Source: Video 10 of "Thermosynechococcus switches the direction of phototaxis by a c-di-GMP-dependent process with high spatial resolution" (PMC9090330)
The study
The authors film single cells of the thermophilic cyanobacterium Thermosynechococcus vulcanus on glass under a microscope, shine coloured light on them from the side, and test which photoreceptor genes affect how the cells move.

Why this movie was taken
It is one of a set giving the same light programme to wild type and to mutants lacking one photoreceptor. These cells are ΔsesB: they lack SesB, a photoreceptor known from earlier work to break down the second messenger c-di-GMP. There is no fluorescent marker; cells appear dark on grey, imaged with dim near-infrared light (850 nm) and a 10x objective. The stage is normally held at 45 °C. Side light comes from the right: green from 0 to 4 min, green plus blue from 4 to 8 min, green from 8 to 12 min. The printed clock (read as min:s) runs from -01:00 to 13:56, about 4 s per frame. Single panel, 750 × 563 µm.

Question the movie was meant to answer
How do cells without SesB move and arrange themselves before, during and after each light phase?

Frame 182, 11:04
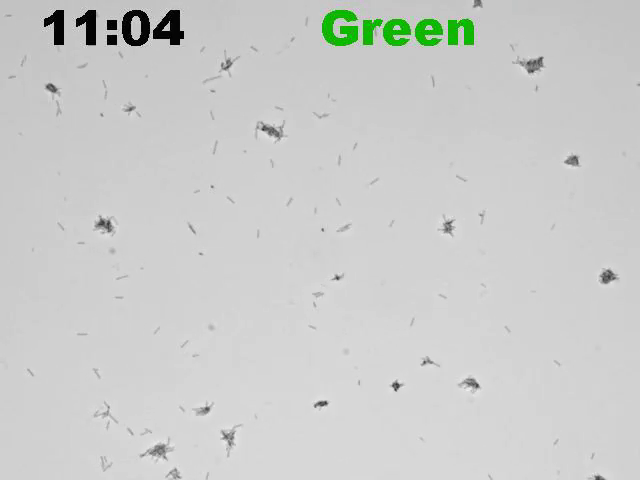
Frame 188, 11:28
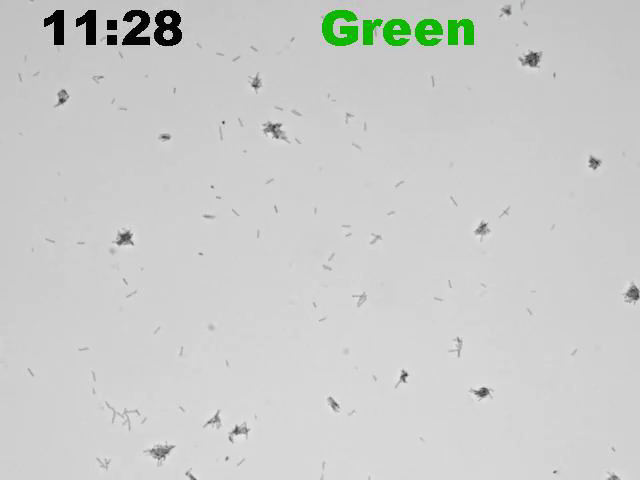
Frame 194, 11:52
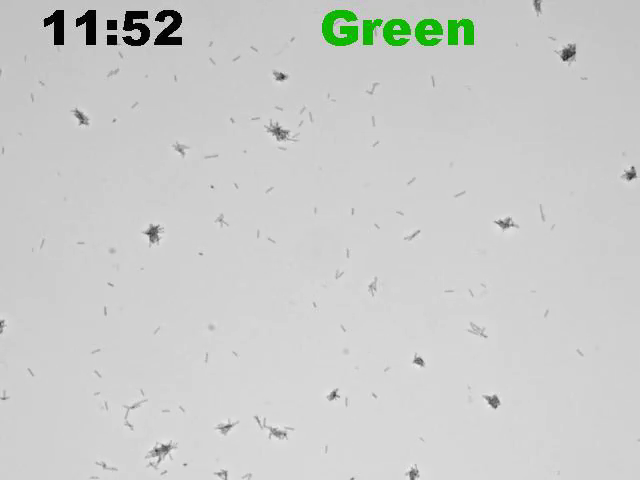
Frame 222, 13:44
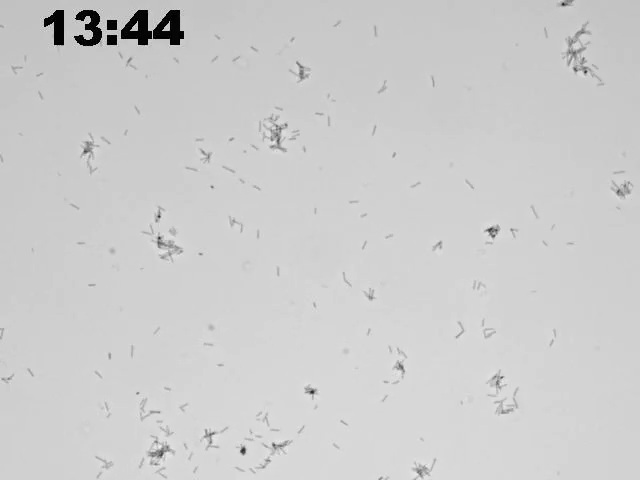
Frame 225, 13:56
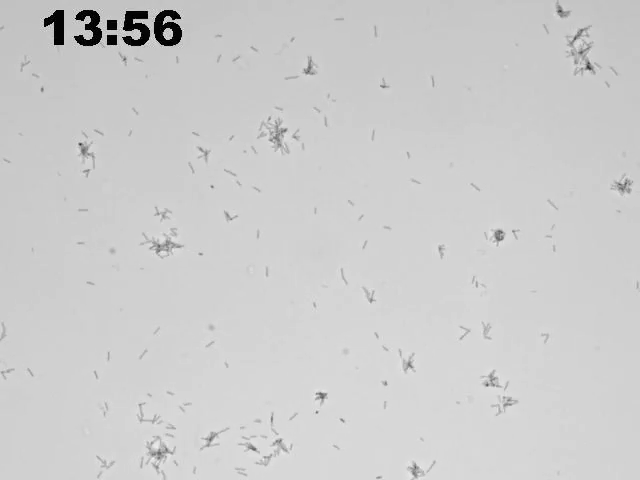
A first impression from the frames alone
Loss of side light nearly stops crawling, and motility then recovers in the dark. Frames: more than half of followable units move late in green, fewer than one in ten at 12:20–12:55, and near half again by 13:44, without shared direction. The same cells crawled well before any side light, so darkness alone is not limiting: the step down is. Recovery without light implies adaptation or a switch of energy source, for example from photosynthesis to respiration (inference). The earlier notes say wild type does the same, so it is independent of SesB. The background programme concerns direction and does not explain a transient arrest of the motor.

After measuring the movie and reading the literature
Crawling bacteria briefly slow when light goes off
When all side light is switched off, bacteria crawling on glass slow strongly within about 30 seconds (8 of 8 switch-offs in six movies) and then move more again, without a shared direction, while it is still dark (clearly in 7 of 8).

What is not tested comes first. There is no inhibitor, ATP or temperature record, no non-motile floor, and one event per mutant. The cause is inference.

Rods crawl on glass by type IV pili. When side light goes off at 12:00 in the dSesB movie they do not merely lose direction: movement collapses. Frame-to-frame decorrelation falls over about 30 s from 0.53 to 0.08, then reaches 0.37 at +80-115 s in continued darkness. Units displaced more than 6 um in 28 s go from 29% of 31 to 2% of 82 to 31% of 62, and late movement has no net direction. Small movements do not stop: the share beyond 3 um is 32%, 29%, 52%. Few individual cells could be followed from stop to restart (1 of 2 here, 3 of 9 in dSesA), so this is a population result. Brightness and drift do not explain it.

All eight light-off events in six movies show the drop. Six fall to 21-25% of the lit value; the two WT green+blue events are shallower (49% and 37%). Recovery is clear in seven; the second green+blue event, in a clumped field, barely recovers. Adding blue causes no fall in 4 of 4 movies, and removing blue while green stays leaves 82-98%. No single Ses receptor is required.

The first reader's observation stands; the interpretation is partly supported. An energy changeover fits the graded fall, partial recovery, lowered plateau in WT (0.49 of 0.75 at 4 min) and return on relight. Against it, cells before first light are about as active as lit ones (Video 5, 0.69 against 0.75; main, 0.55 against 0.53), and light ON also gives brief dips in dSesB and dSesC. An adapting step-down response therefore remains a close rival. I give 50% and 33%.

The paper plots the arrest without discussing it: kymographs in Figs 2F and 3D become near-vertical after light-off in every strain. The text passages read give the light-on delay and the persistence of dSesB aggregates, but no pause or recovery. The nearest known result is Chau 2017: Synechocystis slows by about 40% in the dark after green light, with energetics suggested. What remains new is the depth and time course, with recovery in darkness, in another genus. The group's 2017 PNAS paper could not be read. I class this as a new case of a known kind.

Decisive tests: DCMU and an uncoupler through the step, graded ramps, and labelled pili filmed through the pause.

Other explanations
(1) Adapting step-down sensory response, through another receptor or a photosynthetic redox signal, about 33%. For: transient; vigorous pre-light dark cells; light-ON dips in dSesB and dSesC show that steps alone can disturb movement. Against: slow fall, lowered plateau at 4 min in WT (one event each, 0.49 of 0.75 and 0.51 of 0.67). The pixJ orthologue is deleted in this strain. Untested; overlaps with the energy account.
(2) Pilus re-sorting after loss of the directional signal, about 9%. For: bias vanishes at the same time. Against: WT direction reverses at 4:00 with no fall (99%).
(3) c-di-GMP change, about 5%. For: c-di-GMP generally represses motility. Against: dSesA, dSesB and dSesC each show it (one event each) and adding blue gave no arrest in 4 of 4. Double mutants and other c-di-GMP enzymes untested.
(4) Lamp-related temperature, focus or repeated-frame artefact, about 3%. Against: drift <1 px in the two movies checked, 8 of 8 events at light-off, recovery with the lamp still off, duplicates removed. Temperature was not logged.

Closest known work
Nearest: PMC5340875 (Chau 2017, opened). Synechocystis, green light off 20 min: bias quickly near zero, speed down about 40% in the dark, restored on relight; no drop after white light in earlier work; energetics suggested. Same: green-off slows pilus motility and leaves undirected motion. Left as new: another genus, a deeper early drop (to 21-25% by decorrelation, which is not speed, in 6 of 8 events), and partial recovery while still dark.
PMC13383048 (opened): Phormidium lacuna filaments reverse at light-off and move faster in the dark; no arrest described in the passages read.
PMC4758948 (opened), PMC8609350 (opened), PMC3763999 (opened, a check, no match): nothing on this in the passages read.
Nakane & Nishizaka 2017 (PNAS) was not retrievable and could contain it. Purple-bacterium step-down stops are recalled only; a check gave no paper.

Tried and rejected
Tracked medians and >3 um fractions as headline: biased by lost fast cells and small wobble. Single-cell stop-restart: 1 of 2 and 3 of 9, too few. A check ratios for Videos 5 and 6, including their step ratios: contaminated by duplicate frames, replaced with a check. A light-ON dip in dSesB and dSesC may be real or posture, since cells darken; not pursued, but counted against the energy account. dPilB (Video 11) could not be opened (limit of five), so the non-motile floor is missing.

